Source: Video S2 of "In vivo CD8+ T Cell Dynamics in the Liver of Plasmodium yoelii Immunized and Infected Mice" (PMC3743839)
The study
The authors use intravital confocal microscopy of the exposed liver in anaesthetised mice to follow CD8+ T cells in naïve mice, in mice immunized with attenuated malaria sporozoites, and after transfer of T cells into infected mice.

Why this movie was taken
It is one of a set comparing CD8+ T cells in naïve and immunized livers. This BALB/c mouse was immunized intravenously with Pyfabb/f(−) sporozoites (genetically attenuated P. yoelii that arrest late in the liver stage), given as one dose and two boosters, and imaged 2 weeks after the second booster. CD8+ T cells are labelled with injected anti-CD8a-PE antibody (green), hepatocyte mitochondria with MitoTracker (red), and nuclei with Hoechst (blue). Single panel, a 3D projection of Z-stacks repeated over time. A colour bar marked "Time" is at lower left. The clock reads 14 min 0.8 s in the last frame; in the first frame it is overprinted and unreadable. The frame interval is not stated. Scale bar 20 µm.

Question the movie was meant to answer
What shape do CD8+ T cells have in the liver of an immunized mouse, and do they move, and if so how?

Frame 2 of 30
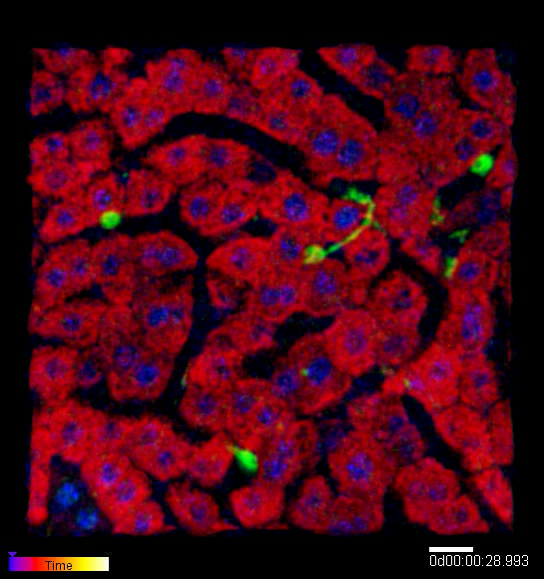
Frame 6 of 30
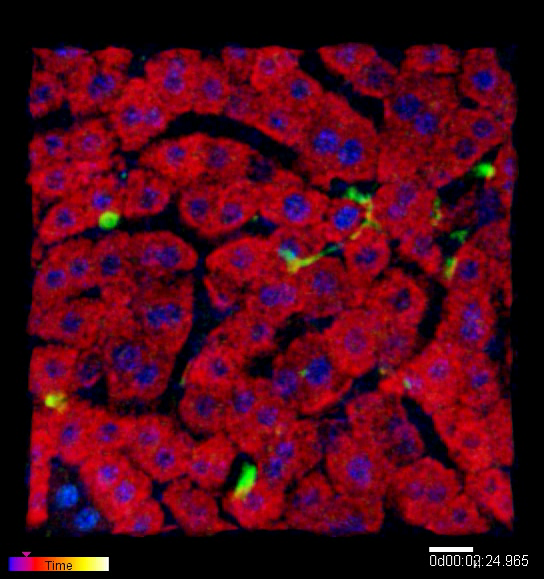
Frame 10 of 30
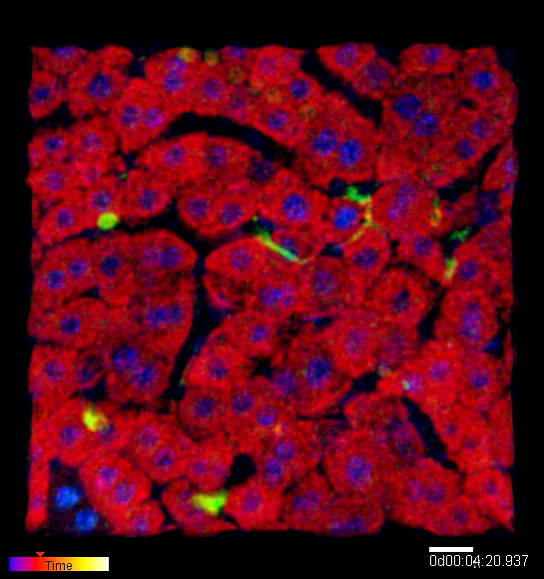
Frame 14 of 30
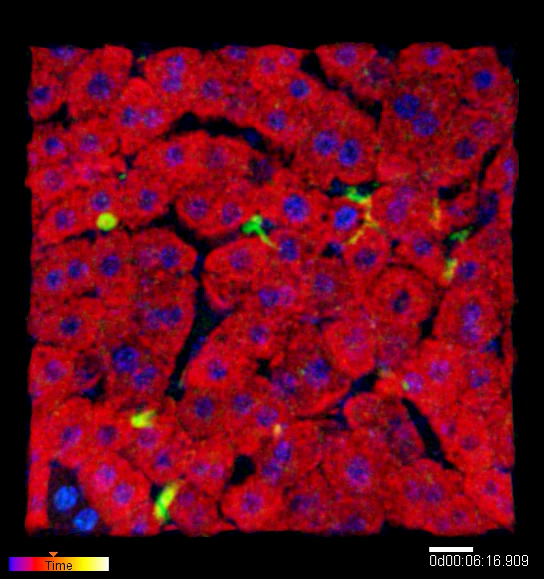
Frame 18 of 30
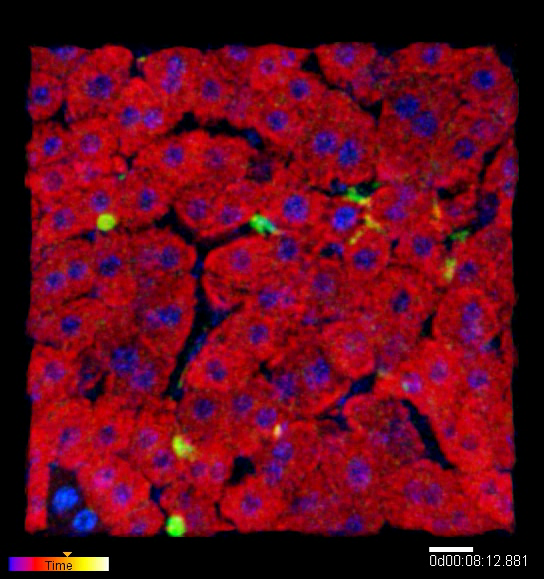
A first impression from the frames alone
A CD8+ T cell leaves a branched sessile CD8a structure, reverses, and returns to overlap it. Seen: in frame 2 the cell's thin process runs up to the fork of the branched patch. The body then crawls away, draws in its rear, pauses near frames 16-18, and crawls back along the same track, overlapping the fork by frames 28-30. Its largest step comes on the final approach. Inference: the patch could be an antigen-presenting cell, such as a CD8a-bearing dendritic cell or a phagocyte holding antibody, that draws repeat visits. A chance reversal in a narrow channel would give the same path. Contact cannot be resolved in projection.

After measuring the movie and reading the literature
A liver T cell wanders off and returns
In one immunized mouse, one crawling liver CD8+ T cell moved about 22 micrometres away from its first position beside a fixed, branched, stained structure, lingered about four minutes, and came back over the structure by a partly different route; why it came back is untested, and ordinary patrolling could account for it.

Why the cell returns cannot be decided from this movie: it would take original Z-slices, a label for antigen-presenting cells, and many cells compared with walks along the real sinusoids. None was available. What follows rests on one cell and one return.

Seen: in this immunized liver a stretched CD8a-labelled cell starts with its tail running into a fixed, forked CD8a-stained strand. It crawls left, loses that connection, lingers about four minutes, then crawls back until it lies over the fork. Its body is 29 um from the fork at first, 52 um at its farthest and 3 um at the end, while the patch keeps its place and brightness. By eye, two other crawling cells in the field do not return.

Three details need correcting. The file holds 15 distinct images about 58 s apart, and frame 1 copies the last time point. The cell does not retrace its track: the lanes lie up to 9.5 um apart, perhaps 1 um less allowing for my drift correction, and join at both ends. This fits opposite channel walls or two routes around a cell; a projection cannot tell which. Whether the last step is the longest depends on the tracker, since the cell merges with the patch then.

Untested: attraction. The final overlap lasts two time points with the body just past the fork. In S3 one cell goes 16 um out and comes back to 2 um with no branched target noticed, a second backs up briefly, and one static stained signal receives no visit in 27 time points. An unfitted one-dimensional walk returns like this in 8-18% of runs, so one return among three crawlers is possible by chance, not expected; the two lanes also make that model inexact. Against my reading, the same patch is overlapped at both ends of the movie. A larger study finds most liver CD8 T cells search without attraction and warns that persistent walks can mimic it, though a minority showed weak attraction.

The patch runs along a hepatocyte border between two lumens, with no assignable nucleus. Antibody uptake by Kupffer or endothelial cells, a CD8a-bearing dendritic cell or a sessile T cell all fit. Its lower arm may include the cell's own tail, but no added brightness was measured.

The authors report shape, patrol and speed, and Figure 2B shows this cell with its tail; I found no mention of the return or the patch. I rate it most likely ordinary sinusoidal patrol, of low interest.

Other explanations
(1) Antigen- or chemokine-directed return to an antigen-presenting cell (about 12%). Needs Z-slices, label and blockade: none possible here. For: overlap at both ends; branched static CD8a-PE signal; Kupffer cells can present to CD8+ T cells in Leishmania granulomas (PMC2837408). Against: 1 event; last overlap covers two time points; no arrest shown; reversal occurs in S3 without a noticed patch; 0 visits to one static S3 signal.
(2) Part of the patch's lower arm is the T cell's own tail, left behind (about 12%; can coexist). For: arm and tail are one strand in frames 2-4, break at frames 8-12, bead at about (352,242) in later frames. Against: fork, upper blob and right arm are present in frame 2; arm intensity falls from 56 to 44-50 and does not rise until frame 26 (54), when the cell re-enters.
(3) Projection coincidence, patch and cell never touching (about 11%). For: lumen area falls tenfold, so depth coverage changes. Against: the tail followed the curved arm in frames 2-4. Not excluded without Z-slices.
(4) Patch identity, a separate question: antibody taken up by Kupffer or endothelial cells, a CD8a+ dendritic cell, or a sessile stretched T cell. Undecidable; no nucleus assignable.

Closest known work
Nearest opened: PMC3743839, the same movie; patrol, shape, speed reported. Left as new: only the description of one return by a separate lane and of the sessile patch it overlaps. 
PMC9580869 (opened by passages): 70-95% of liver CD8 T cells show no attraction to the malaria infection site, and a correlated random walk can look like attraction; 15-20% show weak attraction to parasites already surrounded by T cells. Same organ and caution; target is a liver stage, not a sessile patch. 
PMC10556561 (opened by passages): states that liver CD8 T cells do correlated random walks shaped by sinusoids; own data from brain. 
PMC7527534 (opened by passages): review; amoeboid resident-memory CD8 cells crawl along sinusoids; iNKT cells patrol without directional bias and U-turn at a burn. No return to a branched CD8a structure in passages read. 
PMC2837408 (opened by passages): CD8 T cells contact Kupffer cells in Leishmania granulomas, longer with antigen; other disease, with labels and proof of antigen. 
PMC5048169 (opened by passages): injected anti-F4/80 labels Kupffer cells in the living liver, a way to identify the patch. 
PMC2410242 (abstract only): Fc gamma receptors on liver endothelial and Kupffer cells take up antibody complexes.

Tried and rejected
Fixed-path kymograph: it lost the cell on the way back, revealing the different lane. Drift as the cause of the lane gap: rejected, local shift about 0.6 um, plus at most about 1 um from my own correction. Frame 1 as an earlier visit: rejected, copy of the final time point. Deposition of stained material on the patch: no rise measured. Final step as the largest: one tracker supports it, the other does not. S1 and S4 looked at by eye only. S3 upper pair (about 215,180): segments merge and split, not used.

